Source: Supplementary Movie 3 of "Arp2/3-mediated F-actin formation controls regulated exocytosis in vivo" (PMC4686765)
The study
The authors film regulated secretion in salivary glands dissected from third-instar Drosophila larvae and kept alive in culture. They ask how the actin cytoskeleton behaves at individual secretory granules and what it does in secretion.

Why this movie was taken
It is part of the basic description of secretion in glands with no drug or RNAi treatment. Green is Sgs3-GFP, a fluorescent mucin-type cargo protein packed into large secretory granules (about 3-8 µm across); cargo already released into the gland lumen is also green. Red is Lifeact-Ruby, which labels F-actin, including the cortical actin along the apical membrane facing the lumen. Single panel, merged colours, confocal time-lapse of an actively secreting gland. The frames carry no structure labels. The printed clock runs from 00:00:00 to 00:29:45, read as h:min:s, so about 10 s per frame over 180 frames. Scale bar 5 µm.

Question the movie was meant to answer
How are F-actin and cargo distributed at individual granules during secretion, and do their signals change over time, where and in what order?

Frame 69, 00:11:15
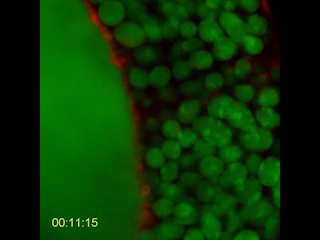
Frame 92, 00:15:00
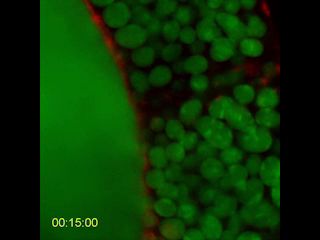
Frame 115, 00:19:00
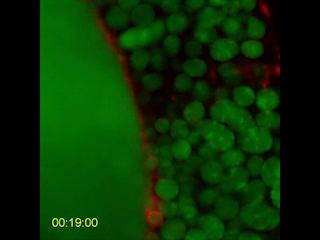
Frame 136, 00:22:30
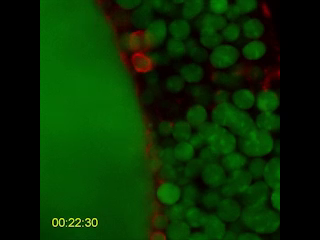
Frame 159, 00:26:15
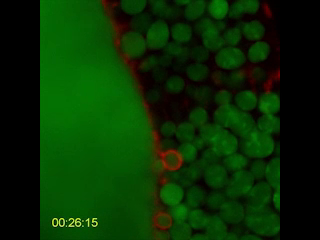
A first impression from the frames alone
A small coated profile stays at one apical site for about 13 minutes while its Lifeact rim strengthens and weakens repeatedly. Seen: a rim around dim cargo is present from about 13:15, weak near 15-17 min, strong at 17:45-19:00, weak at 21-23 min, sharp at 24:30-26:15 and weaker at 27:00. It moves with the apical membrane and does not clearly shrink. Inference: one stalled fused granule may go through rounds of actin assembly and disassembly, or one fusion site may be reused by several granules. Normal shells here last one to three minutes, so either reading is unusual for an untreated gland.

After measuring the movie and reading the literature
One stuck granule regains its actin shell
In an untreated fly salivary gland, one small granule at the secretory surface was followed for about 15 minutes without shrinking or losing its cargo signal, while its actin shell brightened and faded twice, the two peaks lying about six minutes apart.

Glue granules in the fly salivary gland normally fuse with the apical membrane, acquire an actin coat, shrink and disappear; the source figure shows this in about five minutes. The reader flagged one small granule that seemed to stay for 13 minutes while its actin rim came and went.

What the claim needs and lacks comes first. There is no 3D view, membrane marker or pore marker, so fusion, identity and cause are untested. Everything rests on 1 profile in 1 movie.

The observation holds for that profile. True sampling is 15 s, because the file repeats frames. From 13:15 to 28:15 rim Lifeact falls to 40 at 16:45, rises to 107 at 19:00, falls to 44 at 22:30, rises to 95 at 24:45 and fades to about 50 by 28 min. A radial measurement on the same track agrees. Cargo signal stays between 48 and 63 and the outline does not shrink. Motion is smooth, and consecutive cargo images correlate at 0.90 or better. Ordinary granules in the same field shrink after one coat.

Several measurements go against a purely local change. In the first strong brightening the adjacent cortex and the core turn red too. A cortex box correlates at 0.63 with the rim. A separate granule gains its coat near the second peak, and the radius grows. On the other side, lumen and cytoplasm red do not follow the rim, green sharpness only drifts, and the second rim is a crisp ring beside cortex that stays at 42-47. So 1 of the 2 strong brightenings is clean, and one interval is not an oscillation.

The best reading, at about 65%, is one granule that did not empty and was coated twice. Reuse of the site by similar granules is possible but no arrival or gap is seen. Stalling with an open pore and fusing-and-resealing cannot be separated.

The source paper uses the movie only for coating before expulsion; I found no repeated coating in the passages and figures examined. The nearest paper opened, PMC10501449, reports 4% stalling and 23% kiss-and-run in wild-type glands, with multiple cycles of fusion and detachment, some with actomyosin. Segal et al. 2018, which I could not open, is recalled as reporting repeated coat cycles when contraction is blocked. What remains is one untreated example of a known kind. The other five movies opened show no repeat but mostly could not test it.

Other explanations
1. One fusion site reused by successive granules (about 12%). For: single plane, 15 s sampling, radius growth between brightenings. Against: no gap, jump or bright swelling arrival; green patches correlate at 0.90 or better and core green stays at 48-63. A fast swap between similar granules would be missed.
2. Change of plane or focus, or haze from granules above or below (about 18% for the pattern; probable partial contributor to the first peak). For: core red and adjacent cortex rise together in frames 108-118; cortex box r = 0.63; another coat appears near the second peak. Against: green sharpness shows only a slow decline; the second rim is sharp with adjacent cortex at 42-47; the bottom-edge neighbour falls from frame 141 as this rim rises.
3. Bleaching, laser or display change (under 2%). Lumen and cell red do not follow the rim.
4. A lasting apical invagination or retrieved membrane holding lumenal cargo (about 3%). Not excluded in one plane.

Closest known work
Nearest opened: PMC10501449, same gland and markers. Wild-type events: 67% crumpling, 23% kiss-and-run, 6% full collapse, 4% stalling; kiss-and-run vesicles undergo multiple cycles of fusion and detachment, with or without actomyosin recruitment; a CK666-treated vesicle fused again at 11:28. Same: non-emptying, actin-coated vesicles and repeated engagement in untreated glands. Left as new: two measured coat rises, 5 min 45 s apart, on one untreated profile that keeps cargo and position. I did not find that in the passages read, and I did not watch its videos.

PMC5940311 (Segal et al. 2018): not opened, unavailable (located from the references). I recall its abstract as reporting repeated oscillations of actin coat formation and disassembly when contraction is blocked. A lead, not a test; it may already contain wild-type cases.

PMC10038153 and PMC7348895: keyword-read only, no relevant match. PMC4359923 and PMC3388092: search abstracts only, actin coats on fused granules in other cells.

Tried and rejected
Tracking before frame 78: the fit jumps in red haze; earlier rings near this spot are not shown to be the same object. After frame 172 a large coated granule touches the profile, so its cell-facing rim is not its own. A period: rejected, one interval only. Bottom-edge neighbour as a replicate: rejected, cut by the frame. Fixed boxes catch ordinary shells, but other granules enter the same boxes, so their durations are approximate; one ordinary shell (frames 144-172) shrinks over about 5-7 min, longer than the first reader's one to three minutes.

